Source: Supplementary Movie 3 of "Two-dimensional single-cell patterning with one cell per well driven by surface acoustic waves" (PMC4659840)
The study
The authors build a microfluidic chamber on a piezoelectric lithium niobate chip. Four sets of electrodes around the chamber send surface acoustic waves into the liquid, making a two-dimensional high-frequency sound field. They test how particles and living cells behave in it.

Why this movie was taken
It tests control of the field over time. Human red blood cells are suspended in a continuous flow and the field is switched on and off periodically (229 MHz, 0.25 W; wavelength about 15 µm). The view is a single transmitted-light panel; no fluorescent marker is described. The liquid chamber is enclosed by PDMS, with thin PDMS partitions between liquid and air-filled sections. There is no clock, scale bar or on/off label in the first and last frames, and the frame interval is not given. Whether these cells were made rounder in dilute saline, as in some other experiments, is not stated.

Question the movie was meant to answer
How do the positions and motion of red blood cells in a flow relate to switching the acoustic field on and off?

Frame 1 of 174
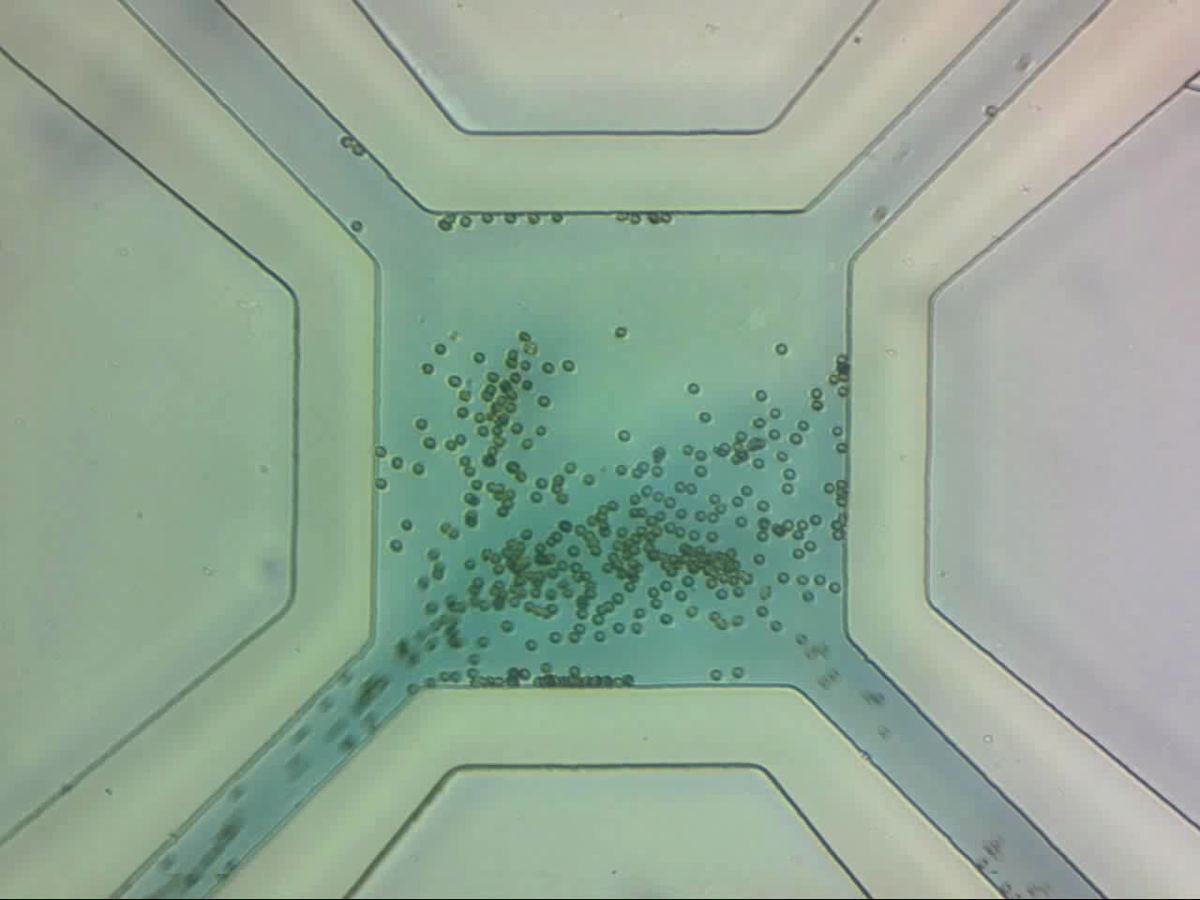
The system is a suspension of human red blood cells, carried by flow through a square chamber with a channel at each corner. Each cell is a deformable, nucleus-free bag of haemoglobin that cannot swim, so its position depends on drag, gravity, contact with walls and neighbours, and any acoustic force. Red cells are denser and less compressible than saline, so in other work standing waves usually push them toward pressure nodes (PMC11021555). One standing wave here would have nodes about 7.5 µm apart; two crossed waves that interfere could instead make a diagonal grid with sites about 10.6 µm apart, a little wider than one cell. The experiment asks whether this force can repeatedly overcome drag and then release the cells.

The cells are now unevenly distributed, crowded in the half of the chamber nearer the two lower channels and sparse opposite. Some line the PDMS walls, where they probably adhere or sit in slow fluid. Most show a dark rim and paler centre, which fits a biconcave disc, though a sphere refracting light could look similar. Cells inside the chamber are sharp, while many in the lower channels are smeared, suggesting faster transport through the narrow passages, or cells out of focus. Crowded patches show no clear regular lattice, but one frame cannot tell whether the field is on or whether the chamber cells are held or merely drifting slowly.

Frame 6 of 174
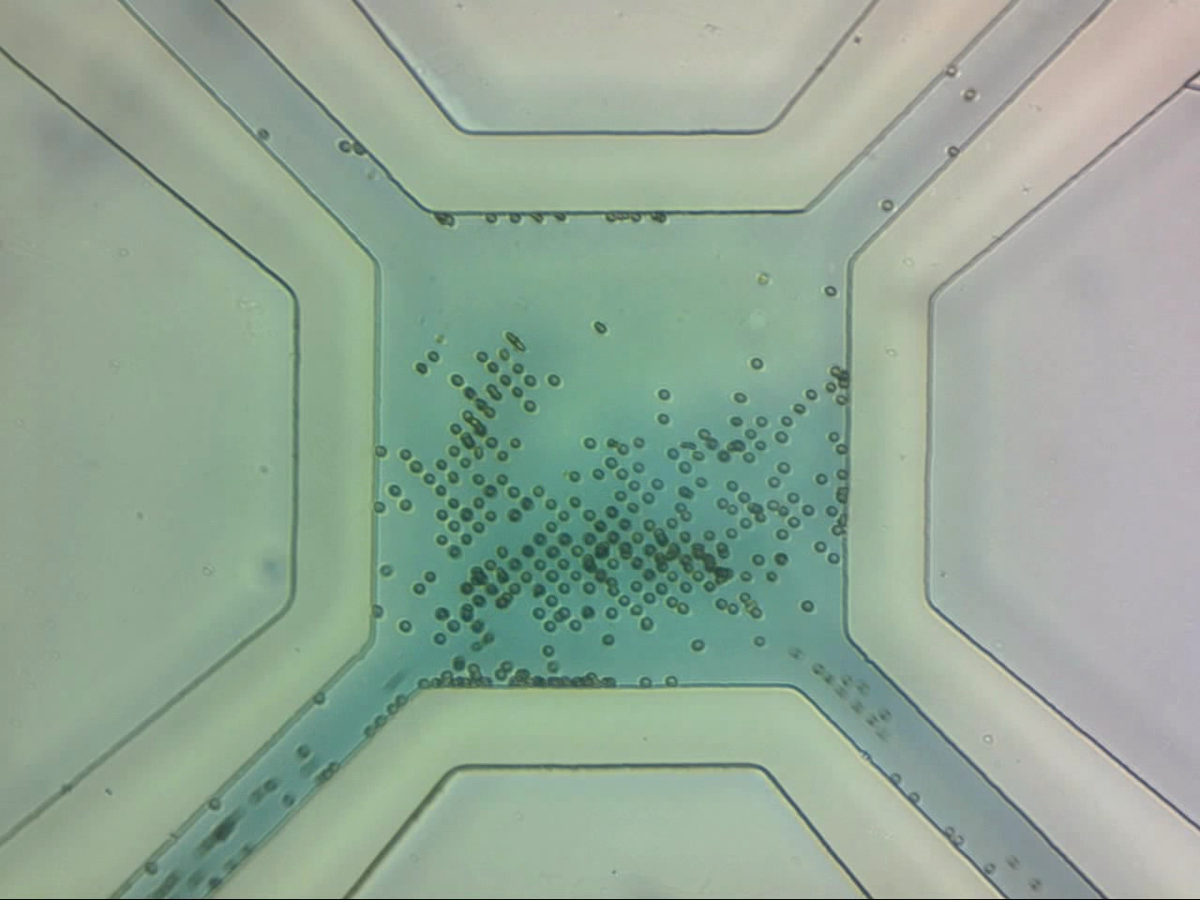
The red cells switch from drifting to being held, which corresponds to the field coming on between frames 3 and 4. Over frames 1–3 they drift leftward in the flow and stay disordered. By frame 4 many have shifted roughly a cell width or less into diagonal rows, and they then barely move through frame 6. An isolated cell in the sparse half stops too, so crowding alone cannot explain the arrest. Acoustic force probably now exceeds drag in the chamber, while changing cell positions in the channels show that transport continues outside it.

Many sites hold single cells separated by clear gaps. Nearest sites lie along the diagonals, about 1.4 cell diameters apart, and the pattern repeats every two cell diameters parallel to the walls. For cells 7–8 µm wide that repeat is close to the 15 µm wavelength, as expected if the two crossed waves interfere. Some dense clumps remain irregular, probably because cells outnumber sites there or overlap in depth. Some elongated profiles could be paired or tilted cells, so deformation cannot be concluded.

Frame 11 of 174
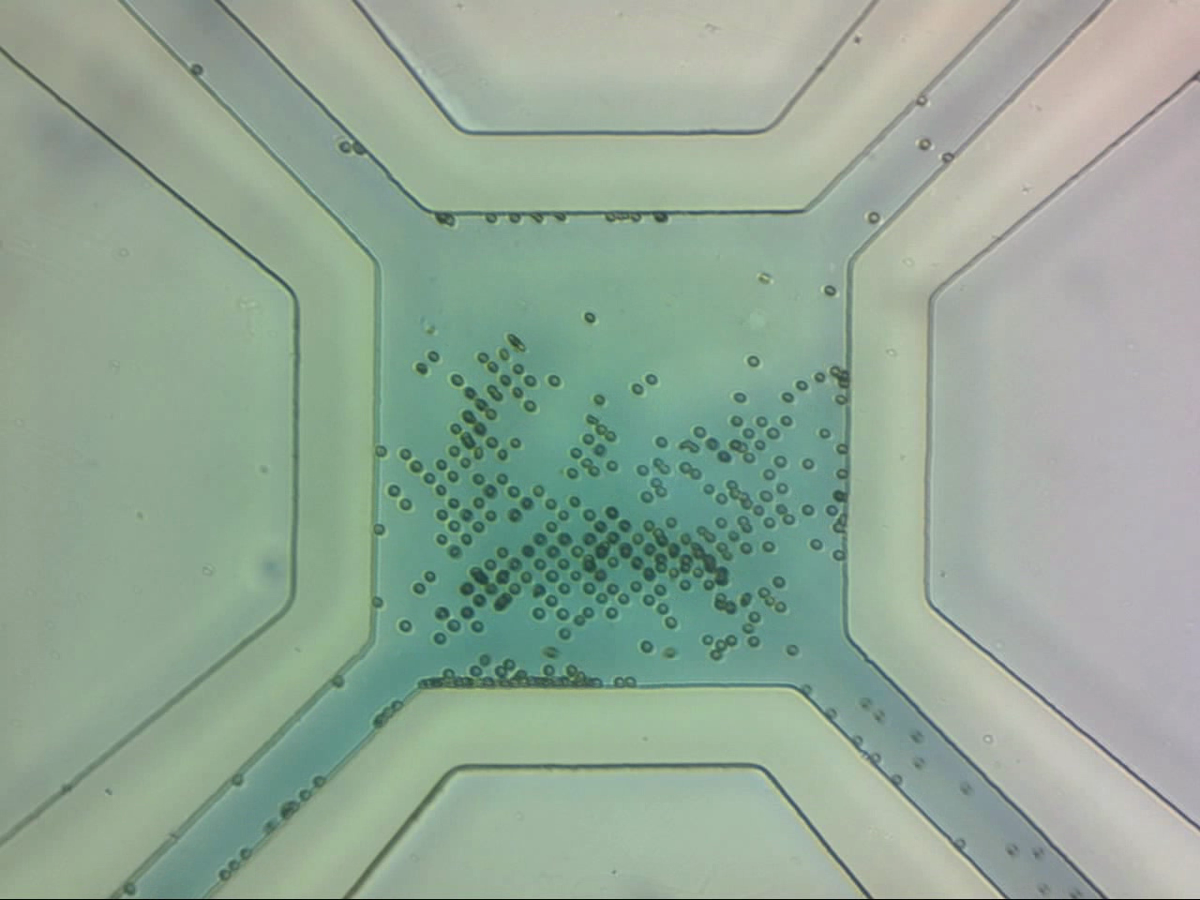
The field appears to stay on, and the chamber now works as a filter: flow continues while most red cells stay parked. The grid near the left wall and the dense central band keep the same sites. A small group carried in through the lower right channel slows inside the chamber and is nearly stationary among the resident cells by frames 10–11. The dense stream in the lower left channel drains away, leaving mostly cells along its walls, as expected if trapped cells no longer replenish the outflow.

Trapping is not uniform. No cell in the left half changes site, but about a quarter of those in the centre and right half step along the diagonal rows, up and to the left, mostly by one site and a few by two or more. The isolated cell moves about one step too, so it is only weakly held, and it has no neighbour to push it. Before capture these cells drifted left without rising, so drag alone does not explain the upward part. Probably the rows act as guides that block sideways motion better than motion along them; a sound-driven push could help. Incoming cells also sharpen as they enter, from slowing, a change in depth, or both. No clear lasting change in cell shape is resolved.

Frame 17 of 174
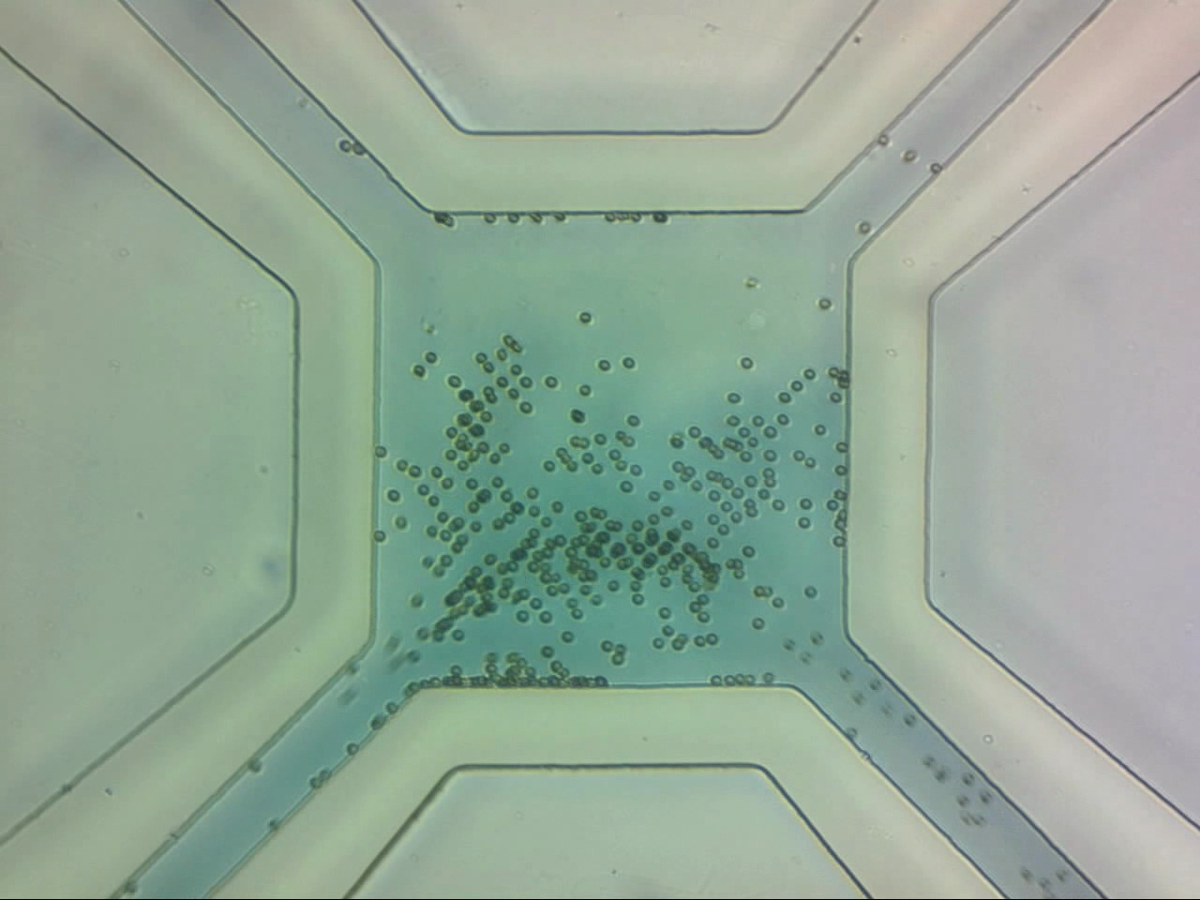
The red cells are held by the field through frame 16, then released by frame 17, so the sound has probably just gone off. Until then the grid and dense band keep their sites despite continuing flow: cells enter from the right-hand channels, some settle along the lower wall, and one leaves by the upper left channel. In the sparser centre and right, some cells still slip one or two sites up and left along the diagonal rows.

By frame 17 the rows break up almost everywhere, and the cells move according to local flow. Those nearest the lower left outlet go farthest, stretching into a stream with smeared cells at its mouth, while cells farther up and near the left wall shift by less than about one site spacing. With no acoustic force, drag alone would do this. A flow surge is less likely, because rows loosen even where displacement is small. Neighbours separate readily in the lower band, arguing against firm aggregation there, and no lysis is evident. Cells on the side walls have barely shifted, but a single frame after release cannot tell adhesion from slow near-wall fluid.

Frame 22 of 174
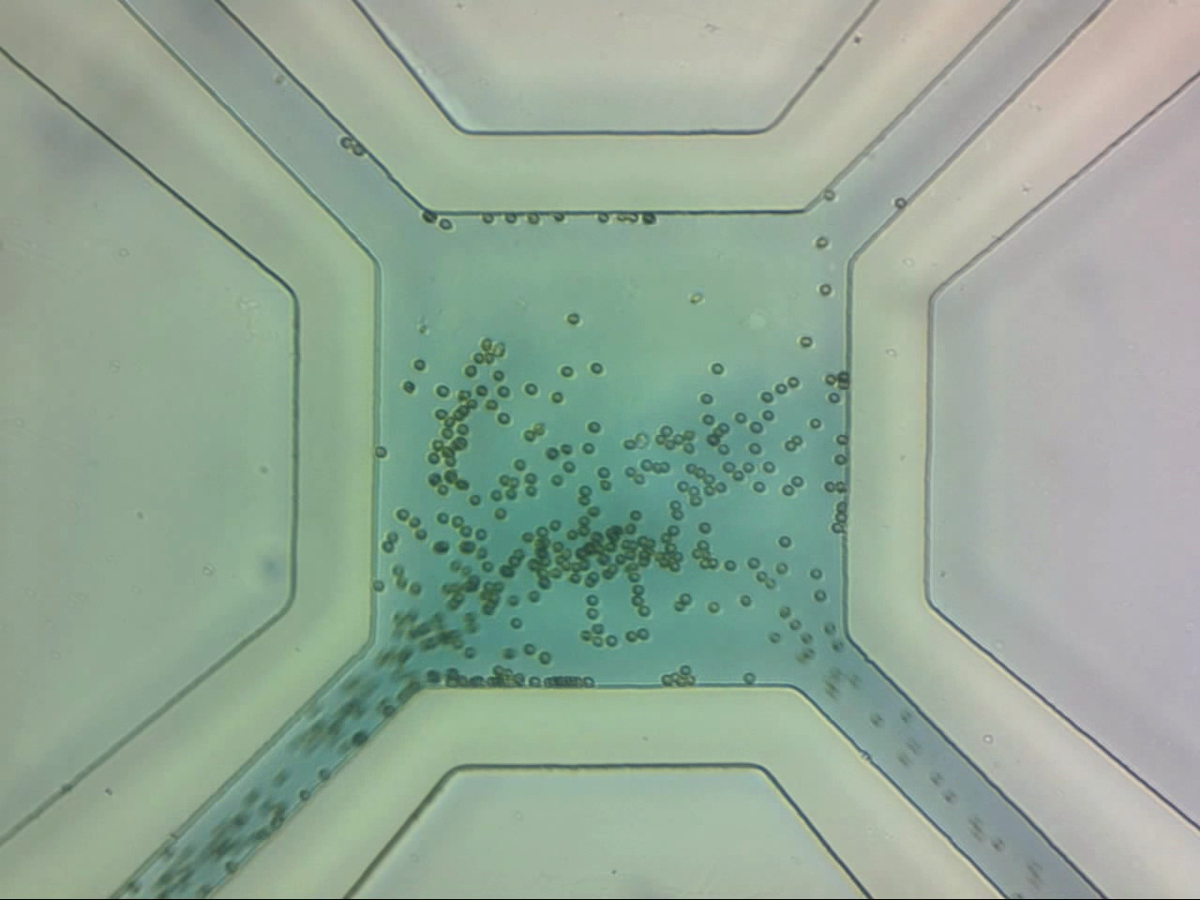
The field appears to remain off, and viscous drag is emptying the chamber of the red cells it had accumulated. Released cells move leftward and converge on the lower left outlet. They speed up there, as streamlines narrow, and refill that channel with smeared cells by frames 19–22. The dense central band drifts only two or three cell widths, while fresh cells keep entering from both right-hand channels.

The diagonal rows do not re-form; cells become irregularly spaced, with pairs and short chains. The chains could be remnants of the rows or weakly touching cells, since laminar flow mixes neighbours slowly. Speeds differ even in the sparse region: one isolated cell creeps about one width while another travels several, probably because they sit at different heights in the flow.

Wall cells are mostly not glued down. Several right-wall cells that were still during the hold now creep up the wall by nearly a cell width, and a small group on the lower wall slides left by several widths. They probably roll or creep in slow near-wall fluid; those that were still during the hold could have been held by the sound as well.

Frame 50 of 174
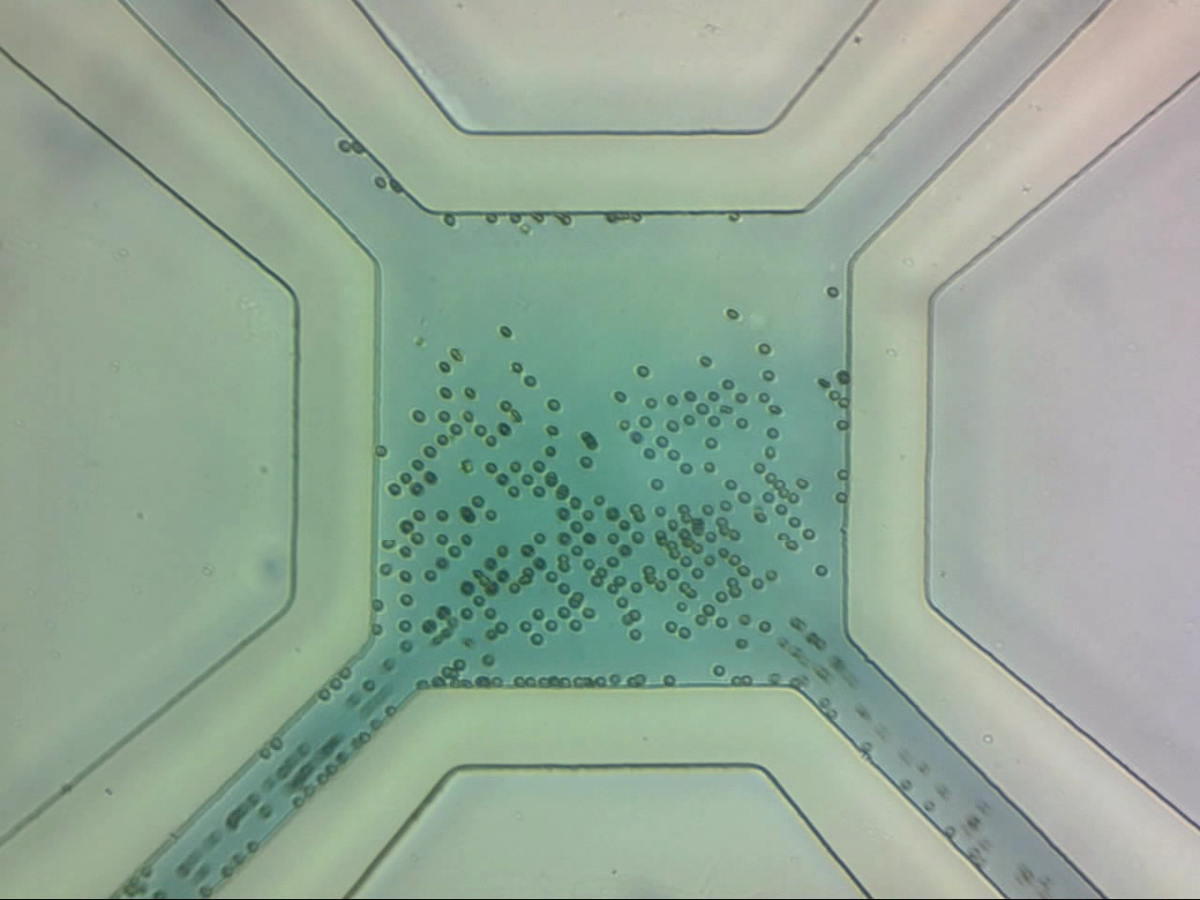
The red cells go through another capture and release and are caught again by frame 50, as expected if the field is cycling. They lock into the diagonal grid by frame 24, hold through 37, are loose by 38, drift until 47 and re-form rows at 48. Different cells fill the grid, yet the sites fall in the same places as in the first hold, so the pattern belongs to the sound field rather than to bonds between cells. The outlet channel drains during holding and refills after release; at frame 50 it still carries cells that escaped before recapture.

The central band now resolves into mostly single-cell sites. Arriving cells instead queue in a tight diagonal line at the lower right entrance by frame 37, probably where drag rivals trapping, and disperse after release. As before, left-half cells stay put while some in the centre and right slip up and left along the rows. Right-wall cells also obey the cycle: they park while the grid stands, then creep about one grid repeat along the wall during the release.

In the upper left, held cells look oval with a shared tilt along the rows, and rounder and randomly oriented when drifting. Acoustic torque probably turns the discs reversibly, as other sound fields do to red cells (PMC6200821), though stretching or two cells in one site is possible. Elsewhere most held cells look nearly round. No lysis is evident.

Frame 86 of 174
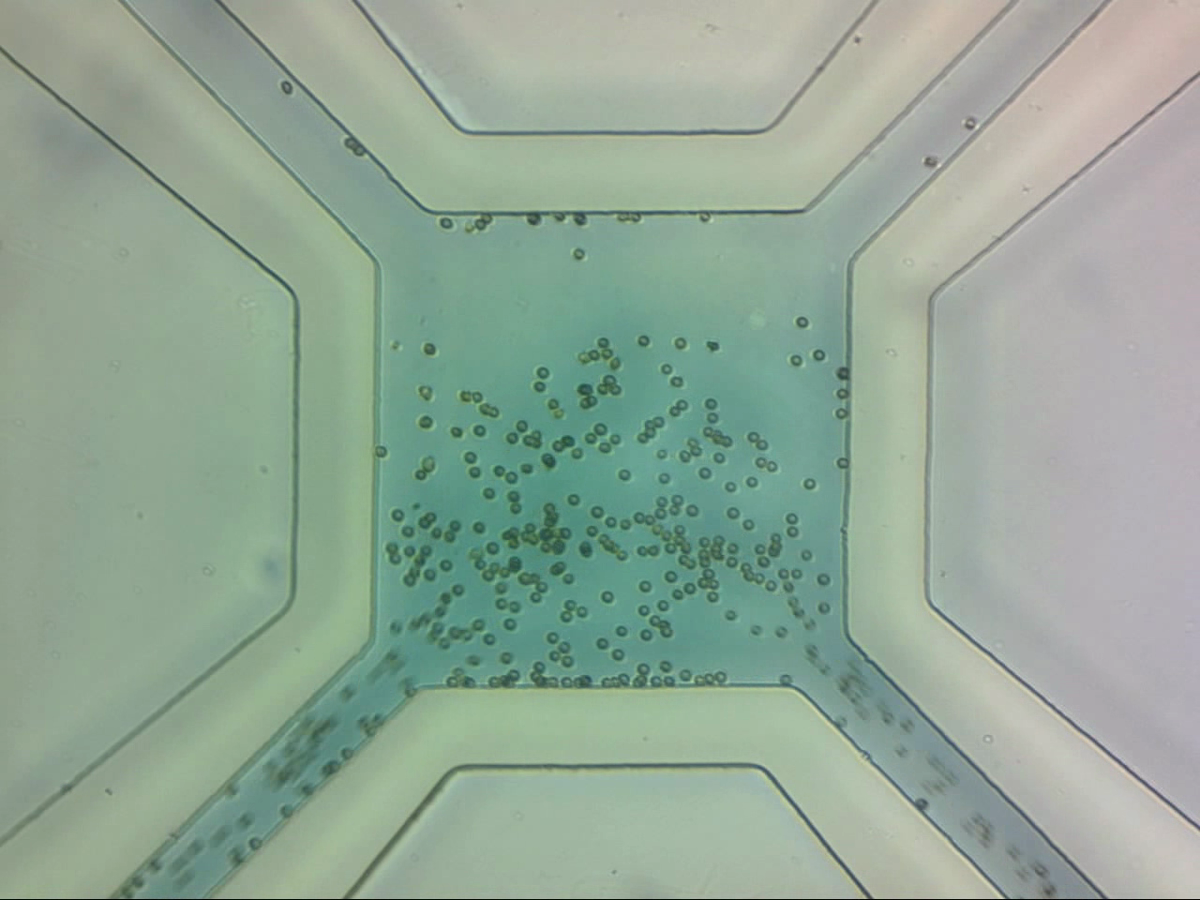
The red cells are drifting again by frame 86, after another release, recapture and release that shows no obvious loss of trapping. They are let go at about frame 60, drift leftward in short chains and clusters, lock into the same diagonal sites at 72–73, hold to about 81 and are loose by 82. The outlet channel empties during the hold and refills by 86. Arriving cells again queue in a diagonal line near the lower right entrance, then spread out after release.

Holding is not purely static, and it is stronger on the left. Left-half cells keep their sites, while about three in ten of those in the centre and right slide up and left along the diagonal rows, a few by about four sites. A lone cell in the sparse upper region drifts left without rising while the field is off, runs up and left at nearly twice that speed once the grid forms, and after release goes back to drifting left at about its earlier pace. Rows that guide cells while drag pulls them left would turn their path, but would not speed this cell up. Acoustic streaming or a travelling-wave push therefore probably adds to drag, unless the cell was lifted into faster flow.

Upper left cells are oval when held and rounder by 86, supporting reversible tilting, though stretching remains possible. No lysis is evident.

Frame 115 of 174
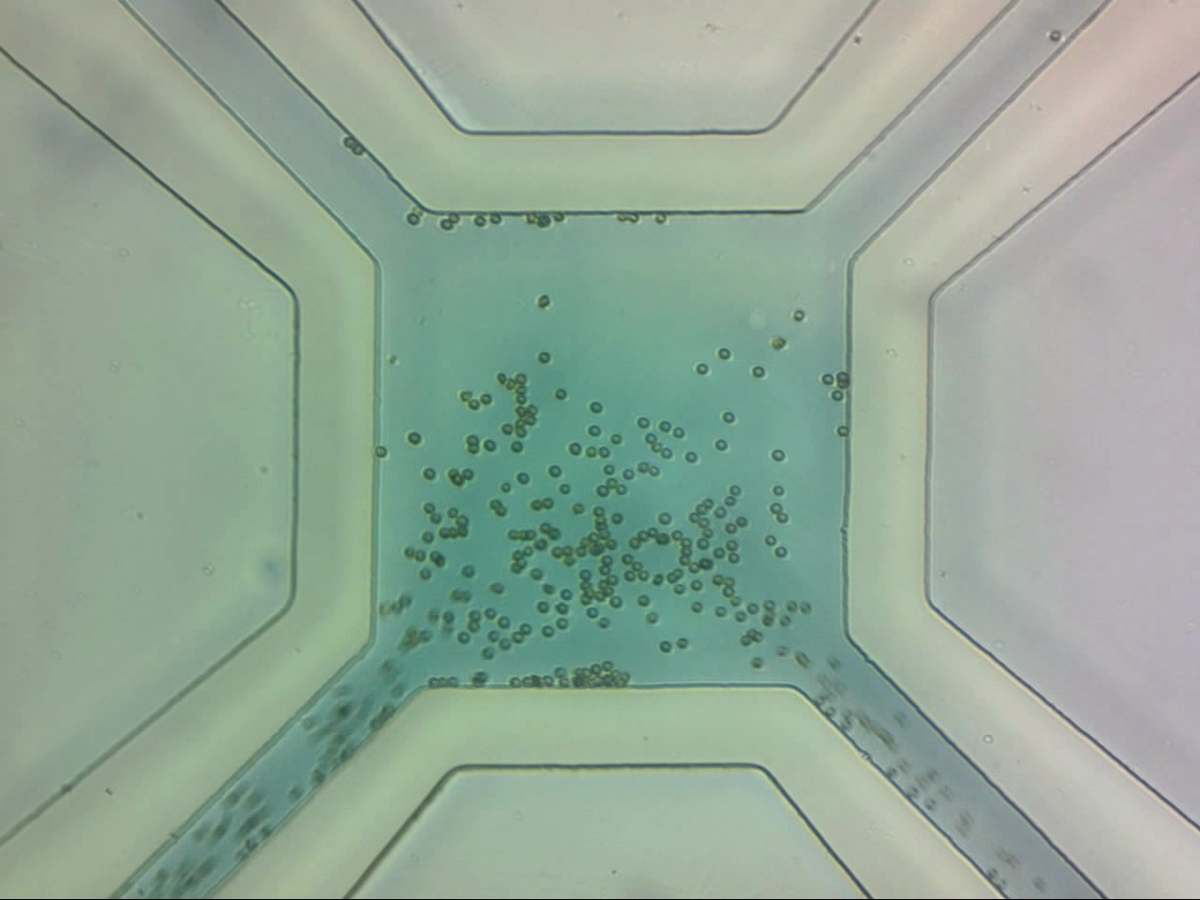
The red cells complete another capture and release and are drifting again at frame 115. They stand in the diagonal grid by frame 93, hold through 103, are loose at 104 and then refill the outlet channel. Releases near frames 17, 38, 60, 82 and 104 fit a regular cycle of about 22 frames, so trapping still switches with no visible fatigue, residual lattice or lysis.

The queue at the lower right entrance drifts left after release and becomes the central clump. Chains are not merely remnants of rows: separate upper-left cells come into contact after release, probably as cells at different heights move at different speeds, though weak adhesion is possible. Lower-wall cells also slide left and heap up mid-wall, probably behind slower or stuck cells; they slow while the field is on but are not arrested as the grid cells are.

A lone upper cell moves left and upward during the hold, then left without rising. The same up-left slip along the rows affects some cells in the centre and right, while the left half stays fixed. This fits flow supplying the leftward drift, with the rows and perhaps streaming or a travelling-wave push supplying the upward part.

